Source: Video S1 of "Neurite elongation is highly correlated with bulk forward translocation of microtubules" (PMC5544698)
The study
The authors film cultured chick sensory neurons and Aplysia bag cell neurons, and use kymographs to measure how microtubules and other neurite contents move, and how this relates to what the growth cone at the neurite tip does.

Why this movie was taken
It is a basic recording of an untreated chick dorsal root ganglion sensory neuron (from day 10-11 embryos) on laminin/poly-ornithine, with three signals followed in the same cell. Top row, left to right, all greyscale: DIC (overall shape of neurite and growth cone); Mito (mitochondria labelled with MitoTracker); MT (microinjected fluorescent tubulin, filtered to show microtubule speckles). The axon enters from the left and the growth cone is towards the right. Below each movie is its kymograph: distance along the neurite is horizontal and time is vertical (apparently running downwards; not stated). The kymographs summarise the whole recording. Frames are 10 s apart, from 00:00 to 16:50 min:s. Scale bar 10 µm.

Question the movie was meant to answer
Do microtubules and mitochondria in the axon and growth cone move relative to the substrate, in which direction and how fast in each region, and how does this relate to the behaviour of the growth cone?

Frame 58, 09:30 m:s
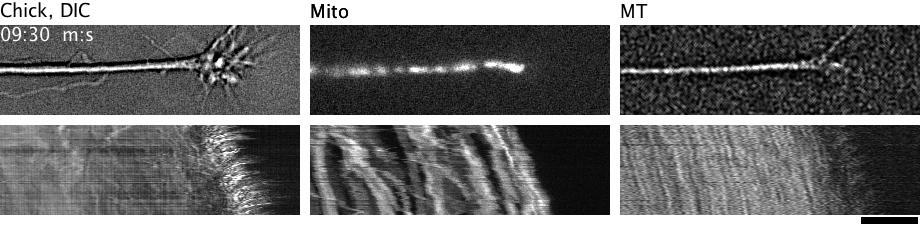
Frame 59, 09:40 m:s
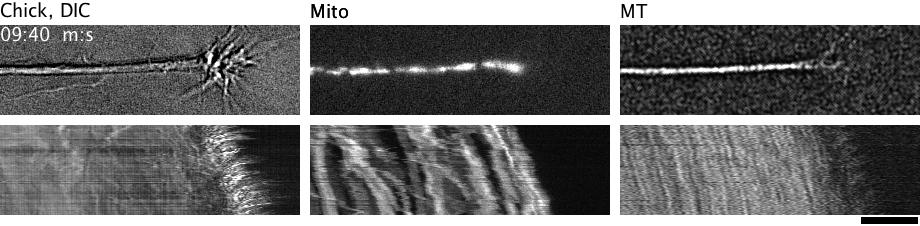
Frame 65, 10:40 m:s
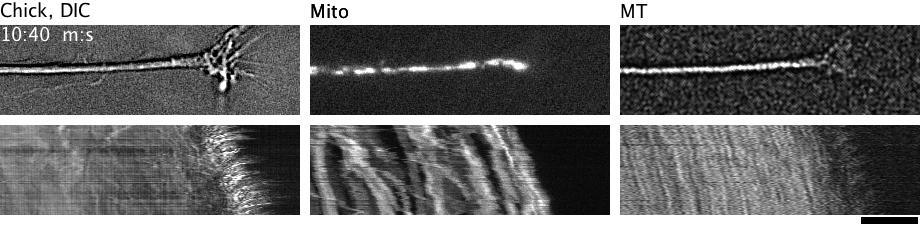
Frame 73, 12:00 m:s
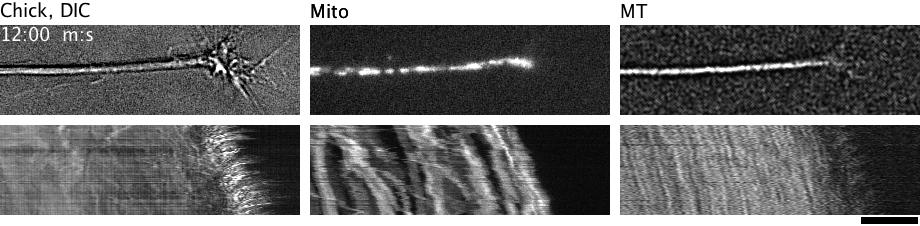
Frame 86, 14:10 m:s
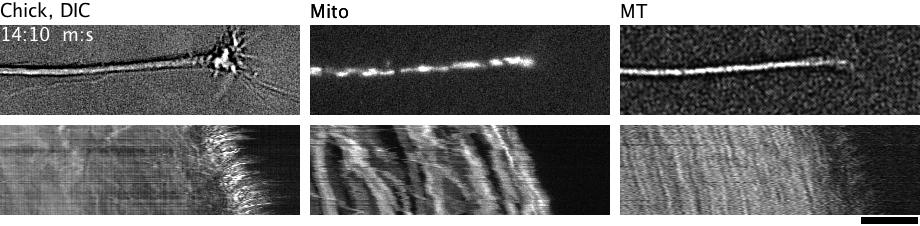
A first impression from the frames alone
A small mitochondrial spur leaves the axon sideways where shaft filopodia are seen, possibly a nascent branch site. Seen: from about 10:00 to 14:20 a dim MitoTracker spot or short spur sits just outside the axonal mitochondrial line, on the same flank each time. At about the same distance along the shaft, DIC shows a short lateral projection in several frames (for example around 09:00, 10:00, 11:30 and 13:20). The notes describe only movement along the axon. Known: in sensory neurons, axonal filopodia precede collateral branches, and mitochondria at the filopodium base support branch formation. Inference: a mitochondrion, or a thin tubule pulled from one, is entering or docking at the mouth of a lateral protrusion while the surrounding lattice drifts tipward. If so, the spur is a second fiducial mark. Whether it drifts with the speckles or holds still would show whether a branch site is carried with the framework or pinned to the substrate. It seems to move little after 11:30, but I have not measured it.

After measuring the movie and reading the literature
A mitochondrion visits an axon's side protrusion and returns
In one growing chick sensory axon, one small mitochondrion climbed about 2.5 micrometres out along a fading side protrusion, did not join the slow forward creep of the axon's contents while it was out there, and returned to the axon within about five minutes without a branch forming.

This rests on one event in one neuron. Its cause was not tested: there is no actin, membrane or adhesion label and no perturbation.

The spur is real and moves more than the first reader could see. A small MitoTracker body leaves the upper flank of the shaft at about frame 60, travels obliquely outward to 2.5 µm from the axis by frame 70, stays out until about frame 80, and has merged with the shaft by frame 89. In frames 65-87 it stands clear of the axon in 23 of 23 frames; the same box passes in only 2 of 62 frames outside the event. A whole-shaft search finds no second excursion.

It coincides with a side protrusion. DIC shows an arch on that flank from about frame 28, collapsing from about frame 58, just as the mitochondrion appears near the base of its proximal leg. The later overlap is modest, 1.7-3.3 SD. No branch remains by the end of the movie, so 'nascent branch site' is not supported here, although a failed attempt cannot be excluded.

Is the spur carried with the framework? No: its axial drift in frames 70-87 is -5.3 µm/h (95% -7.5 to -2.7), while adjacent shaft mitochondria and tubulin advance 2-4 px, about 9-18 µm/h. The spur's rate varies from -10 to 0 µm/h with the window chosen, and late in the event the nearest shaft moves only 0-1 px. 'Not carried tipward' is therefore safe; strict pinning is not. The arch's legs also fail to move tipward, which suggests, without proving, attachment to the substrate.

No tubulin above control is found in arch or spur, though growth-cone microtubules are detected in every frame. A single microtubule could be missed. Outward speed, about 120 µm/h, lies near the retrograde-flow speeds the paper reports, so actin- or membrane-driven motion is plausible but untested. Whether the body is a whole mitochondrion or the end of one is unresolved.

S5 shows mitochondria in thicker side branches and loops, but no brief visit was identified by eye. S2 contains a tubulin-positive loop that moves tipward, unlike this arch.

The paper does not describe the event, and its kymographs remove lateral position. Mitochondria entering nascent sensory branches are already known. What is left as new is small: one timed out-and-back visit, measured against the drift of the axon.

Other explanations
1. End or tubule of an axial mitochondrion, still attached by an unresolved neck (about 15%). For: bridged neck at 62-65 and 82-88 and a shaft mitochondrion below. Against: neck close to control in 70-81. Same event, different object.
2. Microtubule loop bulging from the shaft with a mitochondrion (about 5%). For: S2 shows a tubulin-positive loop (also Figure 2A). Against: no tubulin above control in the S1 arch or spur; the S2 loop moves tipward, the S1 arch and spur do not.
3. Fixed background particle (below 1%): the spot moves out and back. A separate static, bleaching particle lies at x about 92.
4. Focus, tilt, ghost or duplicated frames (below 2%): one flank, one site; no duplicates.
5. Another MitoTracker-positive body or debris (about 3%): no second label.

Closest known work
Nearest: PMC6887118 (opened), chick sensory axons: short mitochondria target into nascent branches, and filopodia arise from actin patches at mitochondria; it cites Li et al. 2004 for mitochondria or parts of them entering dendritic protrusions. Same system and size principle. Left as new: one timed out-and-back visit to a collapsing protrusion, measured against bulk shaft drift; not found in the passages read.
PMC8916118 (opened): mouse branches, including ones without microtubules, are rich in small mitochondria; DIC + MitoTracker at 10 s. Its Video 3 could not be viewed and may hold similar visits.
PMC8440873 (opened): review; transport into branches, stalling at premature branch sites.
PMC5599611 (opened): Myo19 moves to filopodia tips and back with filopodial retraction in stressed cells, not axons.
PMC9065997, PMC5599584: openings only, Myo19 transport on actin.

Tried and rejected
- Static particle as source: rejected.
- Tubulin in spur or arch: none above control. The first DIC mask failed because its reference overlapped the time stamp; redone in a check.
- Long-window shaft drift (frames 31-61, 6-96): low or inconsistent peaks, not used.
- Drift re-tested with block bootstrap, four time windows and seven shaft windows: 'not carried forward' survives, strict 'pinned' weakened.
- Other excursions in S1: none.
- Counting brief visits in S5: not run; low magnification and thick, mitochondria-filled processes make it unreliable.
- Actin, membrane, adhesion and motor tests cannot be run on these data.

